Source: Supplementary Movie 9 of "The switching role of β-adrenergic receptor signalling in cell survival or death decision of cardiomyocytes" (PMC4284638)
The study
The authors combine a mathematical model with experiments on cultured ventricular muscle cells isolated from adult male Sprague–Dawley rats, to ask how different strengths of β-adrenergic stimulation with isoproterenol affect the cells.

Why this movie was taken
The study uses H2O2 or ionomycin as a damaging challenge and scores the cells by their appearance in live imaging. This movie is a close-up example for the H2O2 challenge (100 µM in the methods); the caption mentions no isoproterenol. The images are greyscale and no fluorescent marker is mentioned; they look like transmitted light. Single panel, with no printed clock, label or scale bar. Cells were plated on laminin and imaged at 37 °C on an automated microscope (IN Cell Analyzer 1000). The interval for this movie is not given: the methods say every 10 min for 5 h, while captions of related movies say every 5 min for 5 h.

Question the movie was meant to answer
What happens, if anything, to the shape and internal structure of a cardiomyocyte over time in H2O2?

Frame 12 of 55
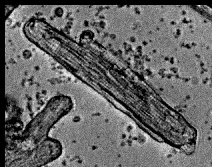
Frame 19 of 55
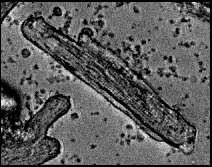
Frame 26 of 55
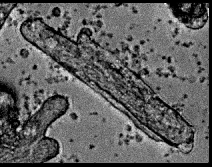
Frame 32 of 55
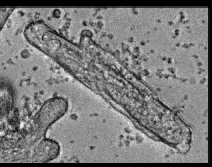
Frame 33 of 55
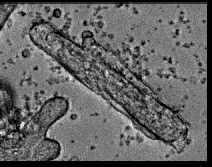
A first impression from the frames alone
Internal disorder appears first at the capped end and reaches mid-cell later, at constant cell length. The frames show granular texture near the capped end by about frames 16-19. Lengthwise striping is still clear at mid-cell in frames 21-22, and most of the rod is mottled by frames 25-28. The outline and length hold until about frame 31. The end that fails first is the one carrying a clear cap from the start. Inference: a pre-existing weak end, perhaps damaged during isolation, may seed injury that moves from mitochondrion to mitochondrion or along myofibrils. Oxidant-driven mitochondrial depolarisation is known to spread in cardiac myocytes, but usually over seconds to minutes. A front taking about ten frames would be a much slower process, such as local swelling or loss of sarcomere register.

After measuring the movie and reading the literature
One dying heart cell disorganises first at one end
In one rat heart cell in hydrogen peroxide, the inner texture broke up near one end about one to two hours before the middle gave way almost all at once, while cell length stayed the same, but other cells showed no such rule.

First, what is against or missing. End-first loss is not a rule: among 11 other H2O2 cells in Movie 3 an end led clearly in 2 and marginally in 2, and in untreated cells 3 of 8 showed late loss led by an end. Whether capped ends fail first was not tested, because caps could not be scored at that resolution. No dye reports mitochondria or sarcomeres, so mechanism is untested.

In the one cell shown at full resolution, the reported order is real. After aligning on debris and straightening the cell, lengthwise-stripe coherence reached half-loss at frame 15.1 near the cap and 25.2 in the middle, a lead of 10.2 frames (90% interval 8.9-11.3). Correlation with the starting image gave a smaller lead, 5.5 frames (3.9-9.1). Cross-striation fraction gave no significant lead. Length was constant through frame 30. Movie 9 is a crop of Movie 3, whose clock runs at 10 minutes per frame, so the lead is about 50-100 minutes.

The change did not march steadily along the cell. The middle 48 px fell within 1.5 frames of each other, and the far side (s44-64) did not trail the middle; its own apparent lead is not significant. The zone between cap and middle was intermediate by one measure and could not be fitted by the other, so an irregular spread that stalls and then accelerates is not excluded.

Focus needed care. Simulated blur lowers coherence at the cap more than in the middle, and nearby debris contrast drifted. But even slight blur would have removed about nine-tenths of the cap's cross-striation power, which instead did not fall at frames 16-19, while contrast rose. A neighbour stayed striped. Tilt and optical phase effects were not modelled. Dark bodies were already near the cap at frames 10-13, and low baseline there may exaggerate the lead.

I infer that granular change of organelles at that end came before local loss of sarcomere register. The source paper reports sarcomere disruption as its death criterion, with start and end images only. The nearest opened paper models oxidant-driven mitochondrial waves lasting seconds, which differ in both signal and time scale.

Conclusion: uneven deterioration in one dying cell, cap end first, middle nearly as a block. The steady front and the weak-end seed are not supported.

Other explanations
(a) Progressive front from the cap. FOR: cap first; s124-144 intermediate by image correlation; a small cap-side-earlier slope in the middle; far side later than the cap. AGAINST: the cap-to-middle lag is 5-10 frames over about 70 px, yet 48 px of the middle fall within 1.5 frames, and the far side does not trail the middle. A constant-speed front is disfavoured; one that stalls and then accelerates is not excluded. 0.1.
(b) Focus or blur. FOR: lower-right debris contrast falls from about 41 (frame 16) to 33 (frame 23); simulated blur of 1.5-2 px lowers cap coherence to 0.19-0.15 while the middle stays at 0.55-0.51, so this metric is blur-sensitive at the cap. AGAINST: even 0.7 px blur would cut cap cross-striation power from about 170 to 17, but it was 275 at frames 16-17 and 183 at 18-19, and cap contrast rose from 6.5-7.0 to 7.1-8.0. Optical phase changes or cell tilt were not modelled. 0.1.
(c) Low baseline and existing granules at the cap advance its apparent onset. The half-times use each region's own baseline and plateau, but this may explain part of the lead. 0.3 as a contributor.
(d) Abnormal ends generally seed injury. AGAINST: 2 clear and 2 marginal of 11 H2O2 cells, and end-led loss in 3 of 8 untreated cells. Caps not scored. 0.1.
(e) Mitochondrial depolarisation wave: no potential dye; modelled waves last seconds. Untested; 0.05.

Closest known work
Nearest opened: PMC7519669 (passages), a model of H2O2 and superoxide spreading mitochondrial depolarisation in cardiac cells; it cites local stress followed after more than a minute by cell-wide depolarisation, with waves of 3-5 s. Same: local oxidant injury before a cell-wide event. Differs: membrane potential, not structure; seconds to minutes, not one to two hours.
PMC4284638 (source, opened): same cell and same sarcomere loss before collapse; no order within the cell.
PMC5487341 (opened at passages): hypercontracture and pore opening in isolated myocytes; no order within the cell in those passages.
PMC2813265 and PMC7077512 (abstract openings only): mitochondrial networks, local to cell-wide depolarisation.
Left as new: only the timing in one cell of granular texture near an end ahead of a block-like central loss at constant length. Searches in checks gave no direct match but cover only openly licensed titles and abstracts.

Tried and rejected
Tests needed and their state. Order in this cell: run, passed in two of three measures. Front: run, no progressive march across the middle. Blur: run, metric found sensitive, but cross-striation power rules out blur at frames 16-19. Repeat in other cells: run, against a rule. Link to capped ends: not run, caps cannot be scored reliably at Movie 3 resolution. TMRM and sarcomere labels: not available.
My earlier reading that both ends precede the centre was dropped: the far side's lead is not significant. Whole-strip coherence and the edge-inclusive Movie 3 test were replaced by interior-only versions; Movie 3 does not resolve sarcomeres and its single-segment times are noisy (cell E tracking ends at frame 27). Movie 10 (ionomycin) shows shortening with spreading ends and is not comparable.

